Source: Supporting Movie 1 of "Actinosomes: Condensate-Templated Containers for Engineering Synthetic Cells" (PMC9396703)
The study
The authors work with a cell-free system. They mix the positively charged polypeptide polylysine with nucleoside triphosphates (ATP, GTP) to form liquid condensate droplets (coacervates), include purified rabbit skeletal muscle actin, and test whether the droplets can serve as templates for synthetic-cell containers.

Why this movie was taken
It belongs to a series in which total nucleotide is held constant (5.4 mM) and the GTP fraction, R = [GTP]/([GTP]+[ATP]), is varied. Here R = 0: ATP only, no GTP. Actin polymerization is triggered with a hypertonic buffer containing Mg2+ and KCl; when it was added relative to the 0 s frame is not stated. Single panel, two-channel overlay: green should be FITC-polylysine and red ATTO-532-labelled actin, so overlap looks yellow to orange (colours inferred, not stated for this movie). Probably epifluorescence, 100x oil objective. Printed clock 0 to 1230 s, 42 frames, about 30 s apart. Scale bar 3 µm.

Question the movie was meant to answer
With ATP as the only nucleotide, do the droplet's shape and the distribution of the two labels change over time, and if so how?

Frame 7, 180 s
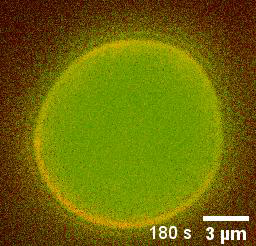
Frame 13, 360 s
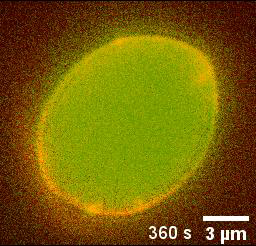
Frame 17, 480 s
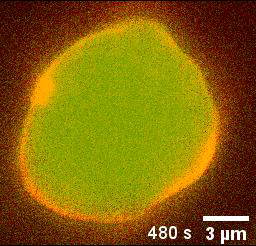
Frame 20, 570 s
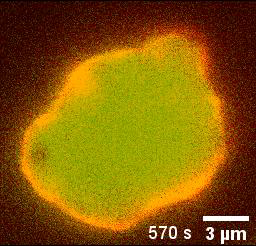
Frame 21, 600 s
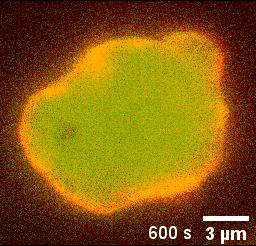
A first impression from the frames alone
The oval droplet may be a flattened disc seen on edge that topples onto its face at 450-480 s. Frames: the long dimension stays near 13 µm while the short one falls to about 10 µm. In one step the outline then becomes about 13 µm both ways, with a large actin clump and a thick arc newly in view. Inference: an oblate body of about 13 x 13 x 10 µm turning from edge-on to face-on would give this jump without fusion or rapid actin growth. Established: a deflating elastic shell can flatten or dimple along one axis. Lying on a flat face would also explain why the same notch and lobes stay in view afterwards and turns look mostly in-plane. The notes list a roll as one option but do not draw this shape history from it. If right, buckling began before 480 s and was hidden by viewing angle. Fusion with an unseen neighbour remains possible.

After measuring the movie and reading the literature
Shrinking droplet suddenly shows a different outline
In the one ATP-only droplet filmed, a smooth oval outline is replaced within 30 s by a wider, lobed one; rolling to show another side is the leading guess, but nothing in the movie proves it or shows a flat disc falling onto its face.

The deciding evidence is missing: there is no depth information and only one ATP-only droplet. What follows is one event in one droplet.

The jump is real. Until 450 s the droplet becomes an oval whose long axis stays near 13.2 µm while its short axis falls to 10.1 µm. Thirty seconds later it measures 13.5 x 11.9 µm, with 20% more area. The short-axis step stands 29 robust deviations from the rest; the long axis barely changes. The outline is not equally wide both ways, as first reported; it is oblong and lobed.

Elsewhere, 32 of 32 consecutive pairs look like the previous outline turned in the image plane, with matching rim actin. Here neither outline nor rim matches, and no more of the old contour survives than between unrelated outlines. The break is not wholly unique: 510-540 s shows a weaker one. The green halo narrows by about a third, as in a widefield model when a shorter axis turns towards the viewer.

A partial roll is thus my leading guess, at 45%, not a demonstrated cause. Several measurements went against it: no single modelled roll fits area, shape and halo together; the red halo does not step; core actin brightness does not fall, although the models lose at least some. A swapped or lost droplet, fusion, refocus and a true snap of shape all remain open.

The narrower story, a disc falling onto its face, is weaker still, about 12%. Such a face should be round and stable; this one is oblong and keeps narrowing at nearly the earlier rate, to 7.7 µm. In its favour, outline area returns to its value at 120-150 s.

Conservation of total label cannot decide. Polylysine appears clipped: flat to the rim here but dome-shaped in the paper's Figure 1c. Actin rises about 10%, yet neighbouring frames rise similarly and modelled rolls alter the total as much or more.

No other movie is ATP-only, and two measured ones show no comparable jump. The paper attributes collapse to osmotic buckling and does not describe this event in the passages read; its Figure 2a droplet collapses within 180 s. Buckling of shrinking coated drops is known. What remains is a caution: the lobes seen from 480 s do not date the onset of buckling in this movie.

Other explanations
1. Lost tracking, an edit, or another droplet (about 18%). For: outline and rim identity break together; arc match is no better than between unrelated outlines. Against: core red on trend (137 -> 139), clock continuous. Background red rises briefly, 54 -> 59 -> 54, which slightly favours a change of field or focus. Not excluded.
2. Fusion with an unseen neighbour (about 12%). For: area +20%, raw whole-field red +9% (z 9), concavities and a clump. Against: arc test finds no excess survival of the old outline, 0.51 against 0.29-0.48, though that test has limited power; green halo narrows; no neighbour visible in frames 10-16.
3. Refocus alone (about 12%). For: halo narrows, background shifts. Against: in the model an unchanged body gains in both axes (12.33 -> 13.14, 9.81 -> 10.38). A different level of an irregular body is possible.
4. Sudden real shape change, snap buckling or sagging (about 13%). For: lobes and arc appear; a flatter body also narrows the halo; 18-19 shows that shape can change fast. Against: rim marks should then still correlate across 16-17.
5. Noise or segmentation: excluded for the size jump by two methods.

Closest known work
Nearest opened: PMC9396703, the source: same droplets, same osmotic-buckling explanation; it lacks only axis lengths and the 480 s jump.
PMC11892344 (opened, passages): evaporating drop with a graphene-oxide shell; isotropic retraction, buckling, then shrinkage of the buckled shell. Same staged collapse of a coated drop; different material and cause.
PMC13039813 (opened, passages): actin in VASP condensates, modelled as deformable ellipsoids with discs and snapping shape changes; driven by crosslinked bundles, not osmotic collapse.
PMC12012692, PMC12874633, PMC12550850, PMC5007325 (search abstracts only): dented or flattened shells and vesicles.
LEFT AS NEW: only a measured axis history for one droplet and a warning about viewing angle.

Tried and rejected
Total polylysine as a fusion test: rejected, green appears clipped. Total actin: not decisive. Core brightness as thickness gauge: not usable in green, and against the roll in red. Mirrored outline 16 against 17: joint score 1.12, above the unmirrored 0.65 but below every lag-1 same-side pair in frames 10-30 (minimum 1.47). Arc survival as a fusion test: no excess, but it also fails at 18-19. Halo direction: irregular.

